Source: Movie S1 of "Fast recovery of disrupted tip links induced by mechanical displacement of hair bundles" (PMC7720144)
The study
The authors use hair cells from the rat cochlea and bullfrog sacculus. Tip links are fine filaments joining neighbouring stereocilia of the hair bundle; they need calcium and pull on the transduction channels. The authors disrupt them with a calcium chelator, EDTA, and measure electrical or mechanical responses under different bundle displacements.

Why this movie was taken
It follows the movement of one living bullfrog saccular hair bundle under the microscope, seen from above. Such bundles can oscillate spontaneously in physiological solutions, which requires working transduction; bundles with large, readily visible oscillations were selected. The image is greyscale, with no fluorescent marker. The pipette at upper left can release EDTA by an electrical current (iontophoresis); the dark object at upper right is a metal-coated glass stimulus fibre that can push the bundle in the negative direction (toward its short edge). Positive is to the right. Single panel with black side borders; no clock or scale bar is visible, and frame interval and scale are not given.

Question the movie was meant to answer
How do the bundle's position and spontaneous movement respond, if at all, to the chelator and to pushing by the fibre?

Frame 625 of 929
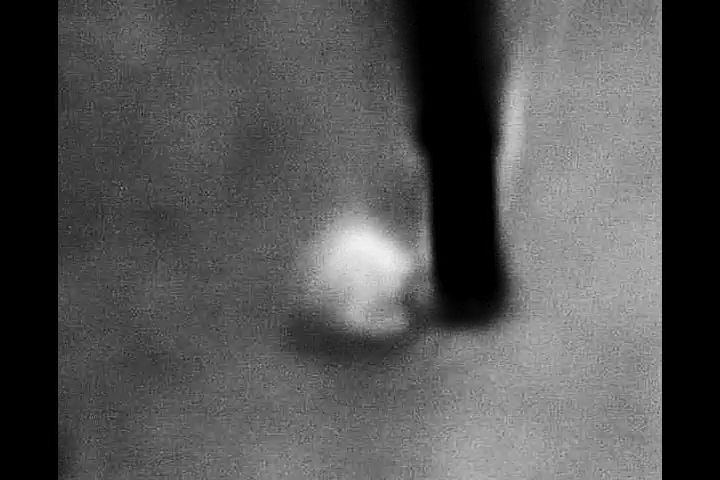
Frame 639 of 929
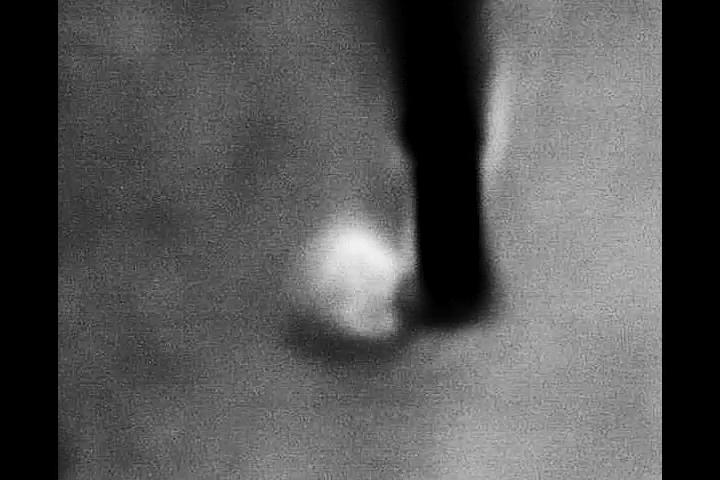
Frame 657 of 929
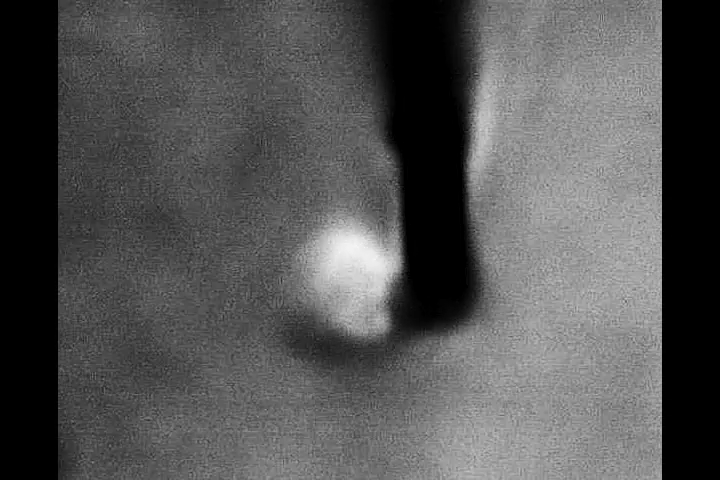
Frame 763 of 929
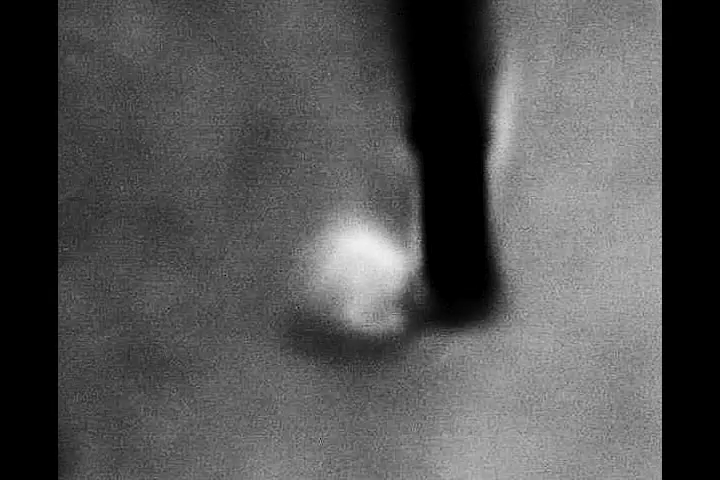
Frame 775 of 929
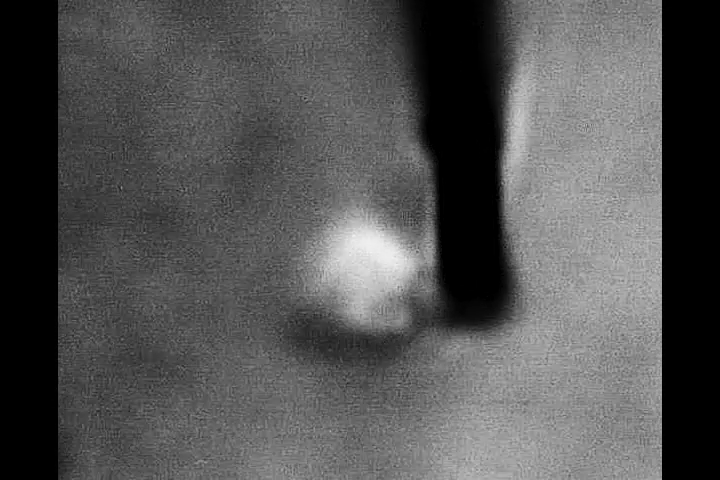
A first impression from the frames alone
A hair bundle silenced beside the chelator pipette regains a more negative rest position and spontaneous oscillation after a sustained push toward its short edge. Frames: the bundle jumps positive and stops swinging at 281-283, is pushed negatively from about 625-639 to 679, and is held until about 737. Once free at 783, it rests about 5% of its width short of its pre-push margin. It then oscillates from about 800, clearly from 821 to the end. Established knowledge: oscillation needs links under tension, working channels and adaptation. Inference: the push overlapped the parted cadherin-23 and protocadherin-15 ends, which rebound within the length of one recording. Rejoining of existing molecules would be much faster than the many-hour unaided regrowth reported in mouse, and could be a rapid repair route. Position and oscillation recover together, which is stronger evidence than either alone. Links and current are not seen, and this is a single sequence.

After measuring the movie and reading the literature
Push restarts a silenced hair bundle (already published)
In one filmed frog hair bundle, spontaneous movement stopped by a calcium chelator returned, smaller, after a fibre pushed the bundle toward its short edge; the paper itself reports and plots this result from the same movie.

Tests missing from the film come first. There is one bundle and one push, no unpushed bundle, and no view of current, stiffness or links. That the push caused the recovery, and that links rejoined, are untested here and rest on the paper.

What is seen is clear. A hair bundle moves by itself only when its links pull on working channels. This one moves through frame 279, twitches negative at 281, jumps about 3.7 px positive by 291 and then falls silent. The fibre pushes it about 17 px toward its short edge and holds it there at 681-735. After release the edge moves again, at about half the original size. Since the focus changed near frame 575, I repeated the test within the later focal plane: 0.86 px from frame to frame, against 0.30 for a simulated still bundle and 0.24 while held. Both halves of the edge move together (r=0.98), and background and fibre correlate weakly (0.26, 0.14).

Three results go against the first reader. The more negative rest position is not established: its sign depends on which pre-push frames serve as baseline, and after EDTA 9 of 18 oscillating bundles moved negative without relinking. Position and movement are therefore not two equal witnesses. Periodic oscillation is not shown by the decoded frames, which undersample it and give no shared spectral peak. The gradual return is only partly supported: a difference from the first frames after release (p=0.016, six steps), but no significant growth within 821-929 (p=0.053).

The reader also missed that the fibre stuck, dragging the bundle positive before it snapped back. Push and drag are not separated here. In the paper, positive displacement never gave recovery, and lectin-coated fibres could explain the sticking.

Partial rejoining of parted cadherins is the best explanation, at about 75%. It is supported by stiffness in 7 bundles and by current in 9 of 16 rat cells; 7 of 16 did not reach that level. Domain unfolding and refolding, which the authors raise, remains open.

None of it is new. Title, abstract, text, movie caption and Fig. 2C report this bundle's recovery, and Fig. 2C plots it. The requested unpushed control is also there, in words without a count. Slow regrowth in mouse, fast rebinding of single bonds and delayed recovery after large deflections are in print. Only technical notes remain: the sticking, the refocus, and an apparently compressed gap in Fig. 2C.

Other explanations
1) Cadherin domains unfolded and refolded without the handshake parting: about 18%. Raised by the authors; neither the movie nor stiffness separates it from relinking.
2) Recovery as EDTA cleared, push coincidental: about 4%. Against: no recovery in about 250 frames of silence before the fibre arrived (289-541), and the paper's quiescent control. For: the movie alone has no unpushed bundle.
3) Positive drag at 763-781 restarted it: about 2%. For: it immediately precedes recovery. Against: in the paper positive displacement never gave recovery.
4) Artefact (fibre shake, stage, noise, compression): about 1%. Against: 2.9x a simulated noise floor, still background, weak correlation with the fibre.
Not exclusive: transient suppression after a large deflection (PMC3591416) could delay the onset, but that work used positive deflections over 1 um and no chelator.

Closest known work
Nearest: PMC7720144 (opened, source), same bundle, result and interpretation; nothing of biological substance is left as new. PMC7870652 (opened): single-molecule tip-link bonds, fast rebinding, cites the source finding; molecular, no oscillation. PMC3679001 (opened): mouse inner hair cells after BAPTA, current by 12 h, adaptation and link composition by about 36-48 h; slow route, no push. PMC3591416 (opened): frog bundles silenced by large positive deflection regain oscillation; no chelator.

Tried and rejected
Splice at 783: large whole-frame change, but background change is only slightly above its neighbours (9.63 v 8.8-9.0 in most), so bundle and fibre parted. Frequency comparison: no shared peak and undersampled. Rest-position comparison: sign depends on the baseline chosen. Noise explanation: rejected by the static simulation and injected-shift control. Gradual growth: only partly supported.

